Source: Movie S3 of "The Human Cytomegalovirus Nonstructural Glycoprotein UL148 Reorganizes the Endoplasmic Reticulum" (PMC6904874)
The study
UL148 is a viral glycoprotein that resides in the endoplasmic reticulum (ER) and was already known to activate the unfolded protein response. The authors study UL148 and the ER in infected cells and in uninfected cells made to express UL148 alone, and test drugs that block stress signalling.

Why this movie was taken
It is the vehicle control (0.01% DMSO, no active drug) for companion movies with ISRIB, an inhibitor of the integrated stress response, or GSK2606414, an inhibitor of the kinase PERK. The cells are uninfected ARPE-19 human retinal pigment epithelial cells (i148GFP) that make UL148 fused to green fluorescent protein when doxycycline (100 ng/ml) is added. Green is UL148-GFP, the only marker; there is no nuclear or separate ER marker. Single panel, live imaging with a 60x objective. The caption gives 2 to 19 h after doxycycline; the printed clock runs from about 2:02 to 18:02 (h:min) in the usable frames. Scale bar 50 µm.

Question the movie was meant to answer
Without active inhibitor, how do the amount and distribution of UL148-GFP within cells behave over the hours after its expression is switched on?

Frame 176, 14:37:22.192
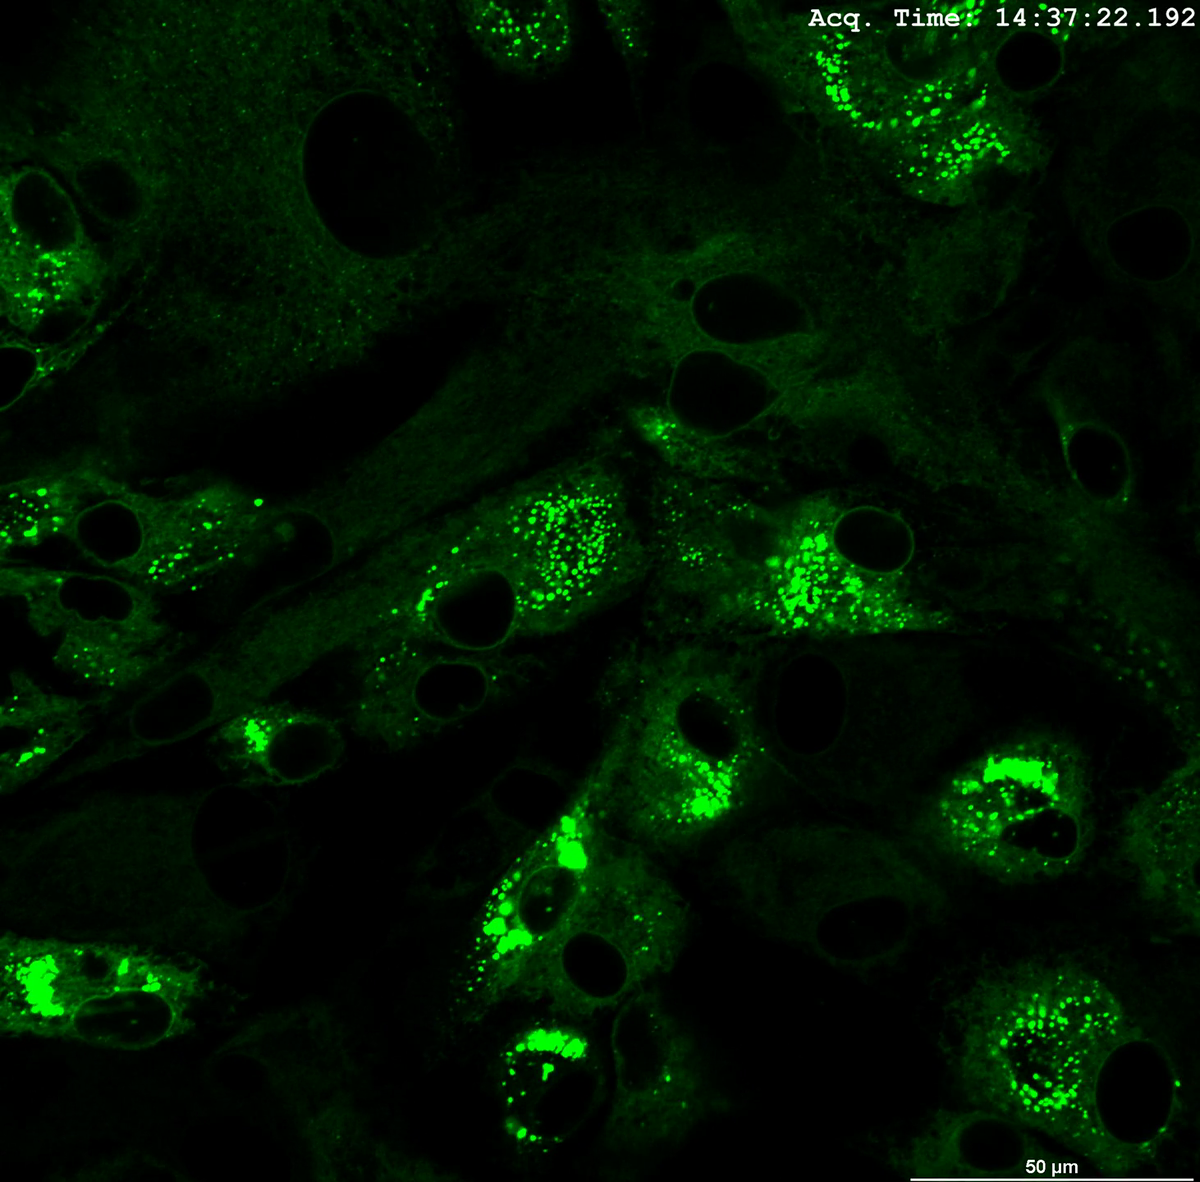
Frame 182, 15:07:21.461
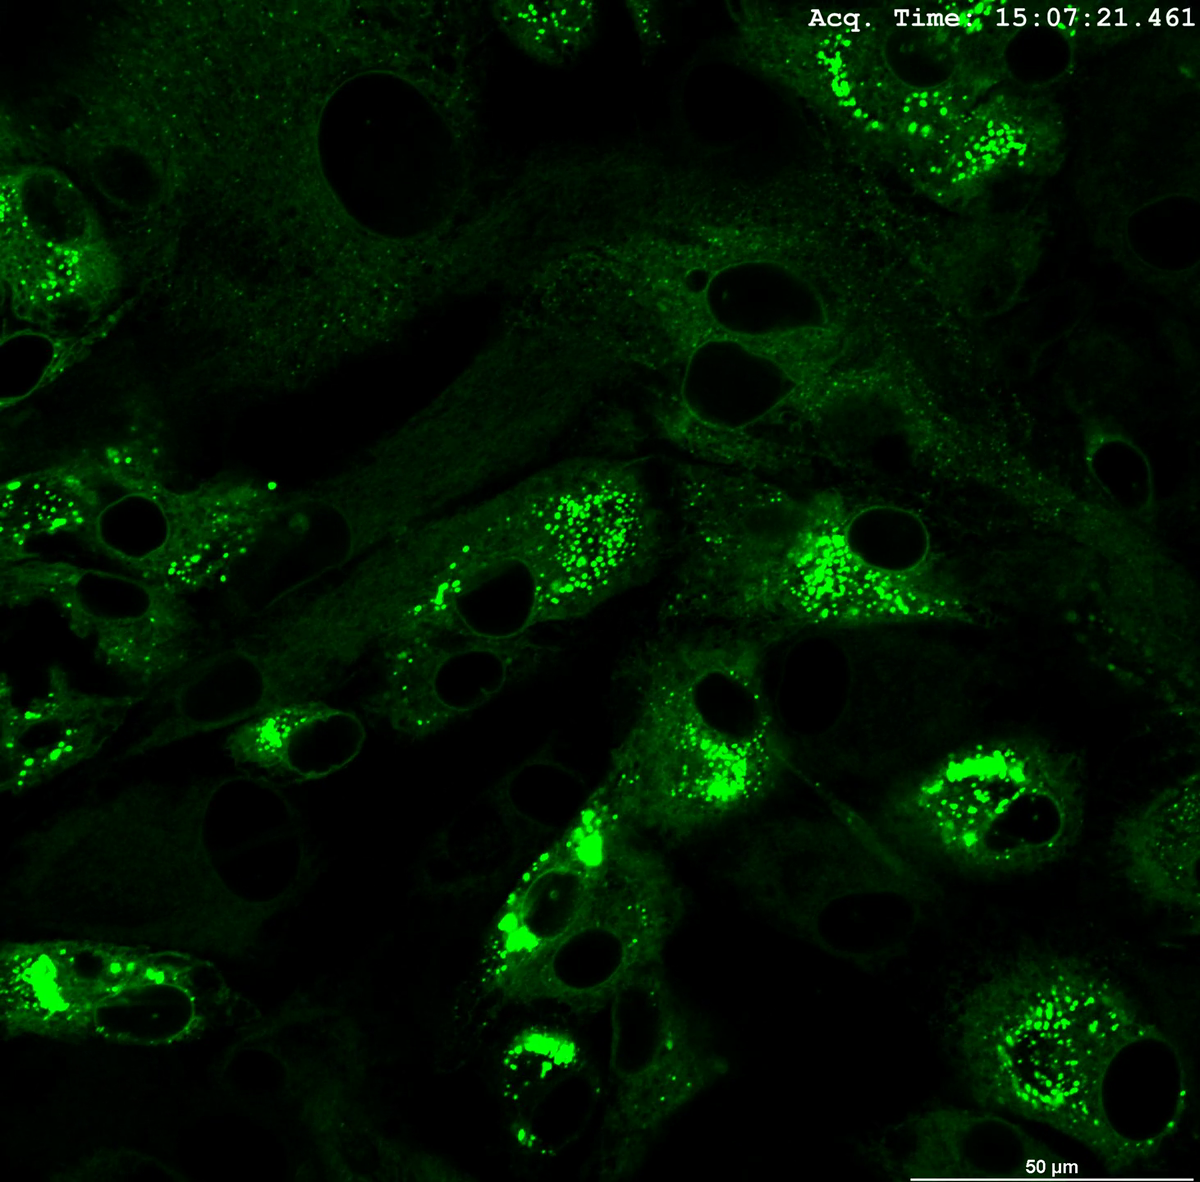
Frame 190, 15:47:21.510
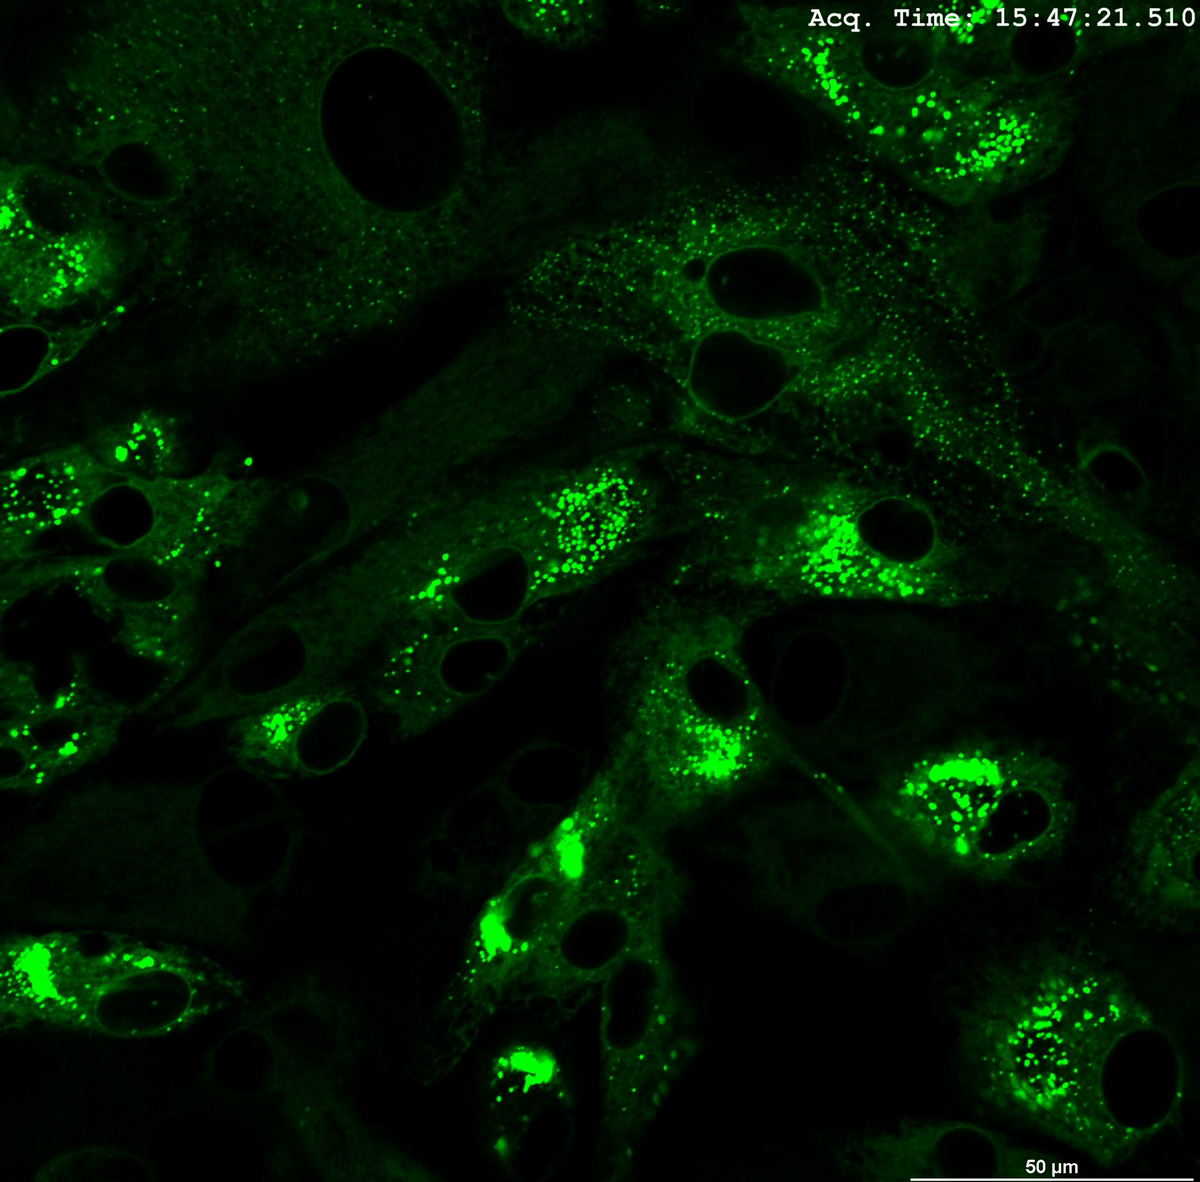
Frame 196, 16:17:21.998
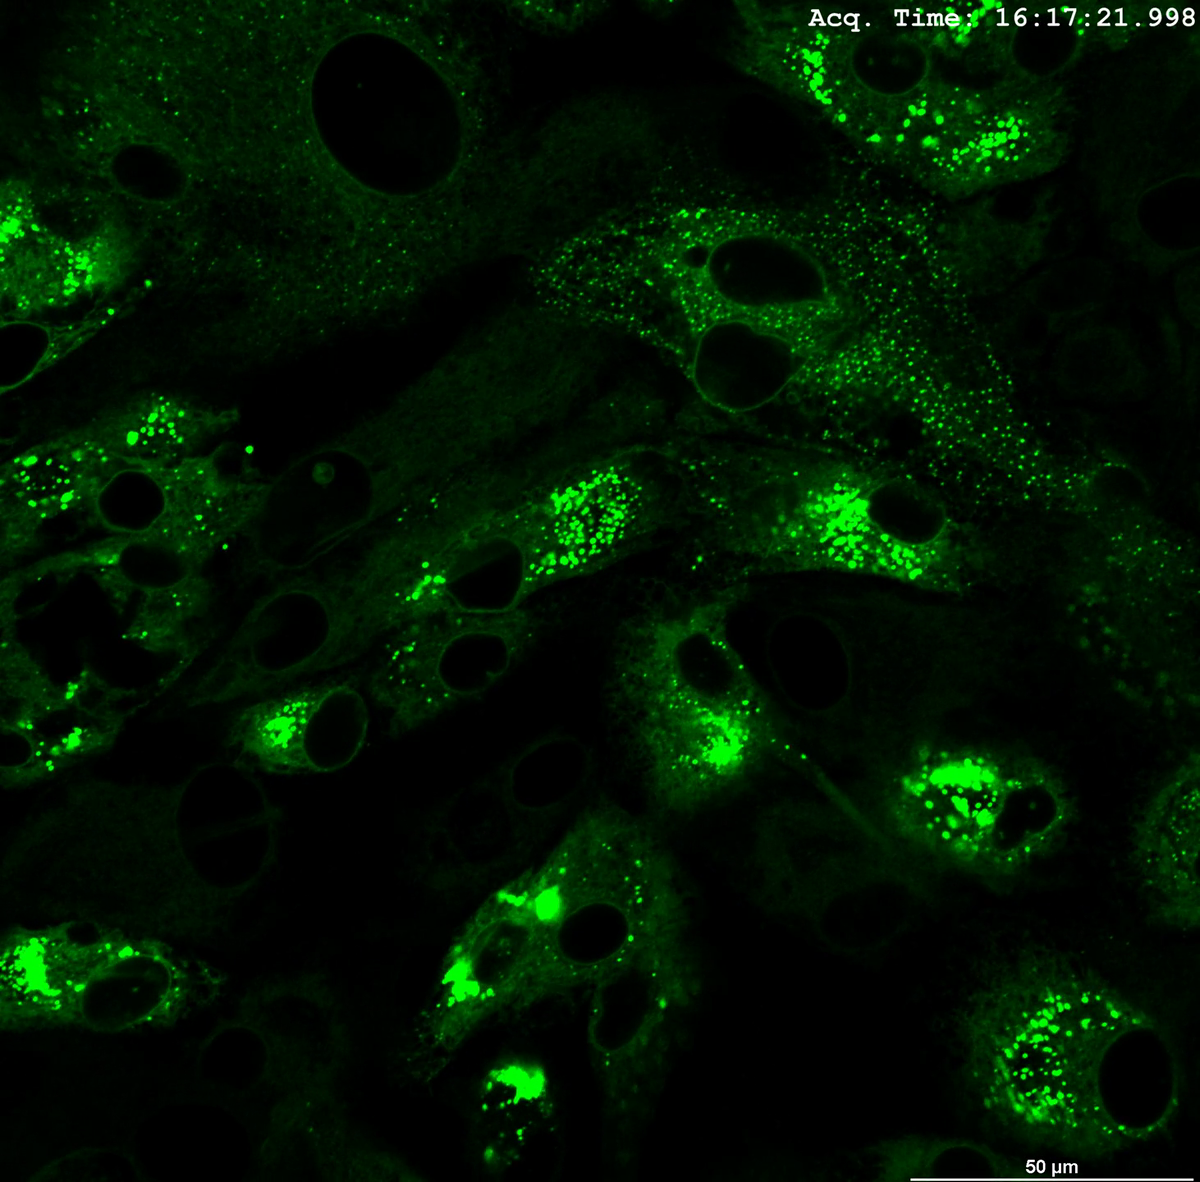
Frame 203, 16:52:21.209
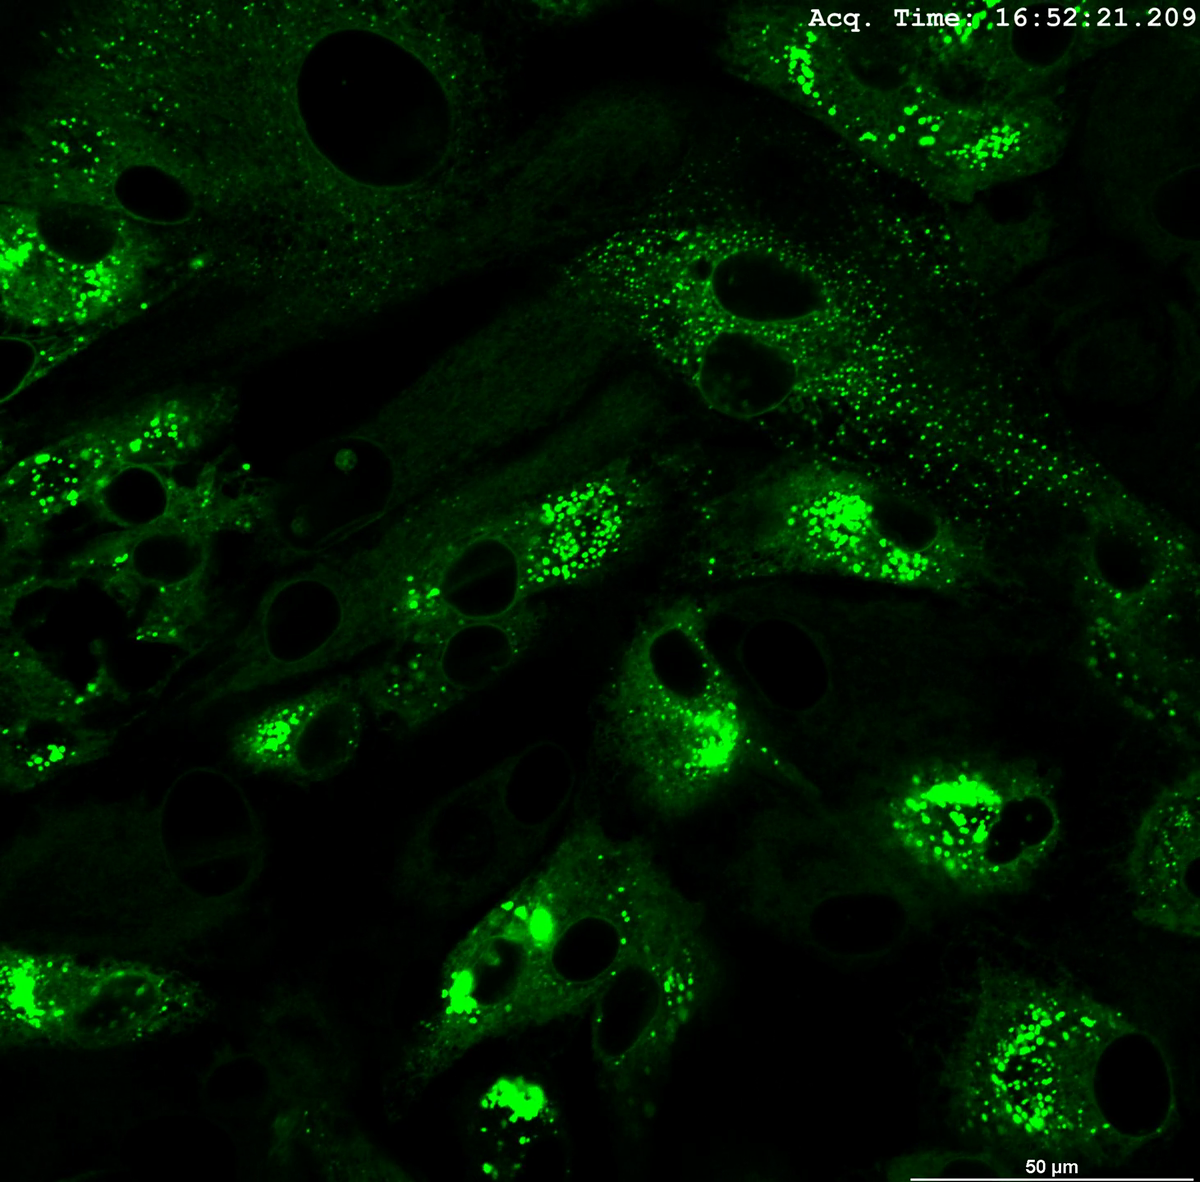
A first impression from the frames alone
Diffuse ER pool rises, then plateaus just as many UL148 bodies appear throughout one large cell, as in a saturation threshold. Frames show this cell staying reticular for about 12 h, then gaining scattered puncta across its whole cytoplasm within about an hour (roughly 14:37 to 15:47). The earlier notes record its diffuse ER signal rising first and then holding steady while puncta multiply. A constant background pool with growing bodies is what a solubility limit predicts (established for phase-separating or self-assembling proteins). That UL148 behaves this way inside the ER membrane or lumen is inference. Appearance at many sites argues against delivery from one source. Slowed synthesis, such as PERK-mediated translational restraint, could also produce the plateau, and a shift in optical section could contribute.

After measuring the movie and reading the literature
Viral ER protein fills up, then clumps
In one large cell the spread-out viral protein in the ER rose about fourfold in three hours and then rose little further next to the nuclei as bright bodies appeared all over the cell, but the outer parts of the cell do not show a plateau and neighbouring cells do not share a common limit.

The strict form of the idea, one solubility limit for UL148 in the ER, came out against in the test these movies allow: in the same field one cell has puncta at about half the diffuse brightness of two neighbours that are still largely reticular. Cell thickness may explain part of this. The decisive tests, a dose series, z-stacks and an ER-volume marker, cannot be run on these files.

What is seen comes from one cell. UL148-GFP is a viral glycoprotein of the ER that the authors show going from a reticular pattern to puncta and then to large, poorly mobile structures. In the large cell with paired nuclei, followed throughout by those nuclei, signal was low until about 12.5 h on the printed clock, then ramped: the nuclear rim rose from 9 to 36 grey levels between frames 150 and 190. Bodies appeared in three of three measured regions within about half an hour. This dispersed onset argues against delivery from one source.

The plateau is only partly there. The rim stays at 35-36 from frame 190 to 210, but the surrounding total rises only 8% in that window, and a second rim measure creeps up 20%. Beside the nuclei, the level between bodies stays flat while the region's mean rises 60%, and adding synthetic bodies to an almost body-free frame reproduces those readings with no growth of the diffuse pool. The other two of three regions disagree: on the right side the diffuse level rose about 1.4-fold between frames 172 and 190, and in both regions it later fell, as the cell retracted and the focal section changed. A relaxing supersaturated pool would look like that, but so would a thinning cell.

Repeats are weak. Reticular-then-bodies occurs in all three other UL148 movies and not by eye in the Rh159 movie, where diffuse signal becomes bright without dense bodies. But of two other cells tracked, the ISRIB one has rim and total both flat once bodies appear, and the S1 one is too noisy. Slowed synthesis therefore remains a serious rival. A role for stress in setting the onset is suggested by the authors' drug results, not tested here.

The paper reports the transition, immobility, drug delay and a soluble pool that levels off as the insoluble one grows. Threshold-driven and stress-promoted ER assemblies are known. What is left is single-cell timing: a plausible new case of a known kind, with one cell behind it.

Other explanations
1) Slowing synthesis or more degradation (PERK/ISR, ERAD): about 25%. For: annulus mean almost levels after frame 190 with the rim; region A slope falls from about 1.4 to 0.5 per frame. Against: region A mean still rises 60% (182-210) with a flat inter-spot level; it cannot alone make bodies.
2) Stress-programmed remodelling, UL148 level secondary: about 20%. For: both drugs delay bodies at similar UL148 amounts; body-free patches late in S4/S5 reach p95 58-63 against 25 in S3, though S1, also without inhibitor, reaches 149 (partly dense cells miscounted as spot-free) and display gain across movies is unknown, so this comparison is weak.
3) Optical section or cell-shape change: about 15% as the main cause, certain as a contributor. For: upper-nucleus area shrinks about 5,300 to 3,800 px after frame 190, signal appears over the lower nucleus, edges retract, and regions disagree. Against: body onset and the slowdown precede most of the shrinkage.
4) Delivery from one source, cell overlap or fusion: under 5%; same nuclei, both rims brighten, dispersed onset.
5) Weak GFP dimerisation: not excluded for UL148-GFP, but HA-tagged UL148 makes structures too and Rh159-GFP does not.

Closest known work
Nearest opened: PMC6904874 (source, opened): same cells and bodies, insoluble fraction growing as the soluble one levels off, FRAP. What is left as new is only the single-cell timing: ramp, cell-wide onset within about half an hour, and a perinuclear diffuse level that stays flat in 1 of 3 regions.
PMC8486381 (opened, passages): mutant proinsulin puncta in the ER behave as liquid condensates that exchange with the diffuse pool; different cargo, and fast FRAP unlike UL148.
PMC8993113 (opened, passages): Z-alpha1-antitrypsin liquid-to-solid transition in the ER, promoted by ER stress; luminal serpin, no induction time course in the passages read.
PMC8368079 (abstract only): mutant huntingtin inclusions in yeast grow above a cytoplasmic threshold; same logic, different compartment.
PMC8289413 (abstract only): buffering clamps the free pool for one-component condensates but fails for multicomponent ones, which could allow cell-to-cell differences.

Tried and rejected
Spot-masked median alone: the mask covers up to 90% of region A late, so p10/p25, nuclear rim and a synthetic test were added. First patch analysis returned no output; rerun sparsely; p25 in spotted patches is inflated by bodies and dense cells can be counted as spot-free, so it is not used as a plateau test. Tracking of the S3 bottom-left cell failed after about frame 75, and the automatic S1 onset at frame 80 precedes visible bodies and was discarded. Cell overlap or fusion was considered for the bright patch near frames 172-178 and rejected as main cause. My earlier reading that S5 repeats the plateau with rising total was withdrawn: both are flat once bodies appear.

